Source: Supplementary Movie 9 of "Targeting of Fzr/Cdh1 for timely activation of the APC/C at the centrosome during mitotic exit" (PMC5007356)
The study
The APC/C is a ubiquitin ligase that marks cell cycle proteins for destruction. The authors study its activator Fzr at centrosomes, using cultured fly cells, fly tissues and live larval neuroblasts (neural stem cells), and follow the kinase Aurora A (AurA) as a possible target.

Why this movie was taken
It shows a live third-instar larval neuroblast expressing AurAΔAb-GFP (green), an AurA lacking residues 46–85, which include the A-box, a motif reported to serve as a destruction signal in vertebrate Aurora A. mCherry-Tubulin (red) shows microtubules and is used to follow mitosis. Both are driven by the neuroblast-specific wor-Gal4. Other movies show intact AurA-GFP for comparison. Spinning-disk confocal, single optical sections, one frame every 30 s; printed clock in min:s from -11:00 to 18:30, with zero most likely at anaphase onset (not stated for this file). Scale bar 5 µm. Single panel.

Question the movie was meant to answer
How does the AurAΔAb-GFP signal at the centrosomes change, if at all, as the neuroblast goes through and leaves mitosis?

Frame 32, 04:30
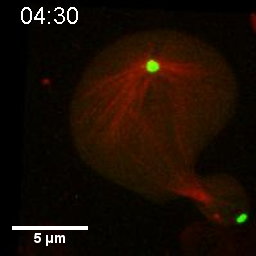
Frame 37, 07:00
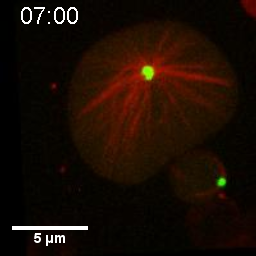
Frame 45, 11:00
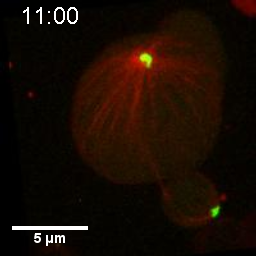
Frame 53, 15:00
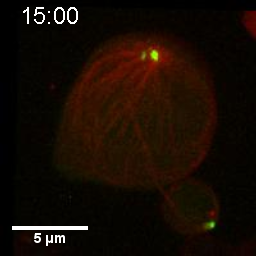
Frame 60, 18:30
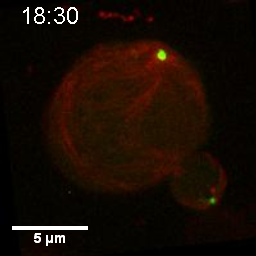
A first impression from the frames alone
AurAΔAb-GFP stays on the neuroblast centrosome long past mitotic exit, and its late fall is bunched around centrosome splitting. Seen: the spot is still bright at 18:30. By the earlier measurements it changes little to 09:00, then falls mostly between 11:30 and 15:00, as one spot becomes two, and ends about 40% below its 07:00 level while cytoplasmic GFP falls only about a tenth. Established: APC/C with Fzr is active from late mitosis, and the A-box lies in the deleted segment. Inference: two loss routes may exist, an early one needing residues 46-85 that is weakened here, and a later local one, such as shedding from one centriole, that does not. Clipped spots could hide an earlier fall.

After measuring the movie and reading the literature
Late Aurora A loss falls on one centrosome
In one fly neural stem cell, a form of the mitotic kinase Aurora A lacking a destruction signal stays on the centrosome after division, and once two spots can be told apart one keeps its signal while the other fades.

Untested first: no marker says which centriole is the daughter, each movie is a single plane, expression is unmatched, and only one deletion-mutant cell is available.

Aurora A normally leaves the fly neuroblast centrosome after mitosis, when Fzr directs the APC/C against it. This movie asks what happens without the A-box region.

The observation holds in this cell. The summed signal changes little until about 10:00, then falls 43% from its 07:00 level by 18:30, about two thirds of it between 11:30 and 15:00. Its abruptness is exaggerated: half is one frame step at 12:00, which partly recovers in a clip-resistant sum. That sum falls by 40%, but mainly from 13:30 to 16:00.

More informative is which spot loses signal. From 13:00 the brighter spot stays at about 14-16k, while its sibling drops from 8.0k to under 1k by 17:30 without widening, as simple defocus would predict. Focus is not excluded: a pole of this cell vanished and returned around anaphase, and red also falls at the sibling.

Resolved unequal loss is seen in 2 of 5 cells. The second is Spd2-DK, where Fzr is not loaded: near-equal unclipped spots become 15.4k against 3.1k at 25:00. fzr RNAi persists, but two spots cannot be resolved. Spd2-WT loses both. The intact control's lobes fade together, then one dot of about 2-3k remains, so one-sided retention may not need weakened clearance.

Other measurements go against the reading. In Spd2-DK the fading spot lies nearer the cell tip. The small daughter cell's centrosome also loses most deletion-mutant signal after 13:00, with focus jumps. In Spd2-DK two peaks precede the fall by about 2.5 min, so splitting is not an immediate trigger.

The likeliest account, inferred, is that leftover AurA follows the known interphase asymmetry in which the daughter centrosome keeps material and the mother sheds it (PMC10074082; PMC7433902). The first reader's two routes are partly supported; that the late one is A-box independent is untested.

The paper reports persistence (8 of 12 cells) and plots a plateau near 40%. What appears to be this cell is in Fig. 6c, its dim sibling unmarked. Only the apical centrosome was measured. Supplementary Fig. 13a and Fig. 6d seem to exchange the deletion and fzr RNAi labels.

Verdict: persistence is already published; unequal sibling retention is a modest new case of a known asymmetry, seen in two cells.

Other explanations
1. Focus, about 20% as main cause of the sibling's fading; it surely affects single steps. For: single plane; the lower spindle pole of this cell drops from 20.7k to 1.6k by -00:30 and returns to 15.6k at 01:30; red at the sibling falls too (10.0k to 2.8k), as defocus or loss of its aster would both give. Against: it dims over more than 4 min without return and without widening; in Spd2-DK the faded spot stays visible for 15 min, and green falls to about 0.24, red to about 0.45.
2. One smooth, slowed APC/C-Fzr loss through other degrons, with spots differing only in amount, about 20%. For: the paper's mean curve falls smoothly; capped timing differs. Against: the bright spot is flat or rises while the sibling falls. A rise on one spot could be new loading, not retention.
3. Overexpression swamping destruction: not separable; it can coexist with the main reading. The main movie is displayed brighter (peak 255, control about 180).
4. Bleaching, under 5%: the bright spot does not fall after 14:00.

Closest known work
Nearest: PMC10074082 (opened, passages; overlapping authors). In interphase neuroblasts the daughter centrosome stays active and attached while the mother sheds Polo and material; AurA is an APC/C-Fzr substrate in vitro and in cultured cells. Same asymmetry; left as new is only that stabilised AurA-GFP itself becomes unequal between siblings.
PMC5007356 (source, opened): same cell, persistence and plateau; no per-spot fates found.
PMC7433902 (opened, passages): active daughter and inactive mother centrosome through Polo, Centrobin, Wdr62; no AurA in passages returned.
PMC4113110 (opened, passages): review of daughter-centrosome retention; no AurA passage returned.
PMC9713472 (opened, passages): human AURKA A-box is an FZR1-dependent degron; no neuroblasts.
PMC2668763, PMC7328152, PMC7026481: abstracts only. Conduit and Raff 2010 and Lerit and Rusan 2013 seen only as citations; they could hold AurA data.

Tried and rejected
First tracker lost the main neuroblast spot; replaced by seeded tracking. Two-Gaussian fits were unstable for overlapping spots and are not used per spot. A check stopped with a script error after the main movie; the others were rerun in a check. Splitting as an immediate trigger rejected from Spd2-DK timing. Bleaching rejected. Intact AurA persisting equally long was looked for and not found (control, Spd2-WT). A second spot was searched for in fzr RNAi and late control and none resolved, so neither supports unequal loss. Width test for defocus showed no widening, which weakens but does not exclude focus.

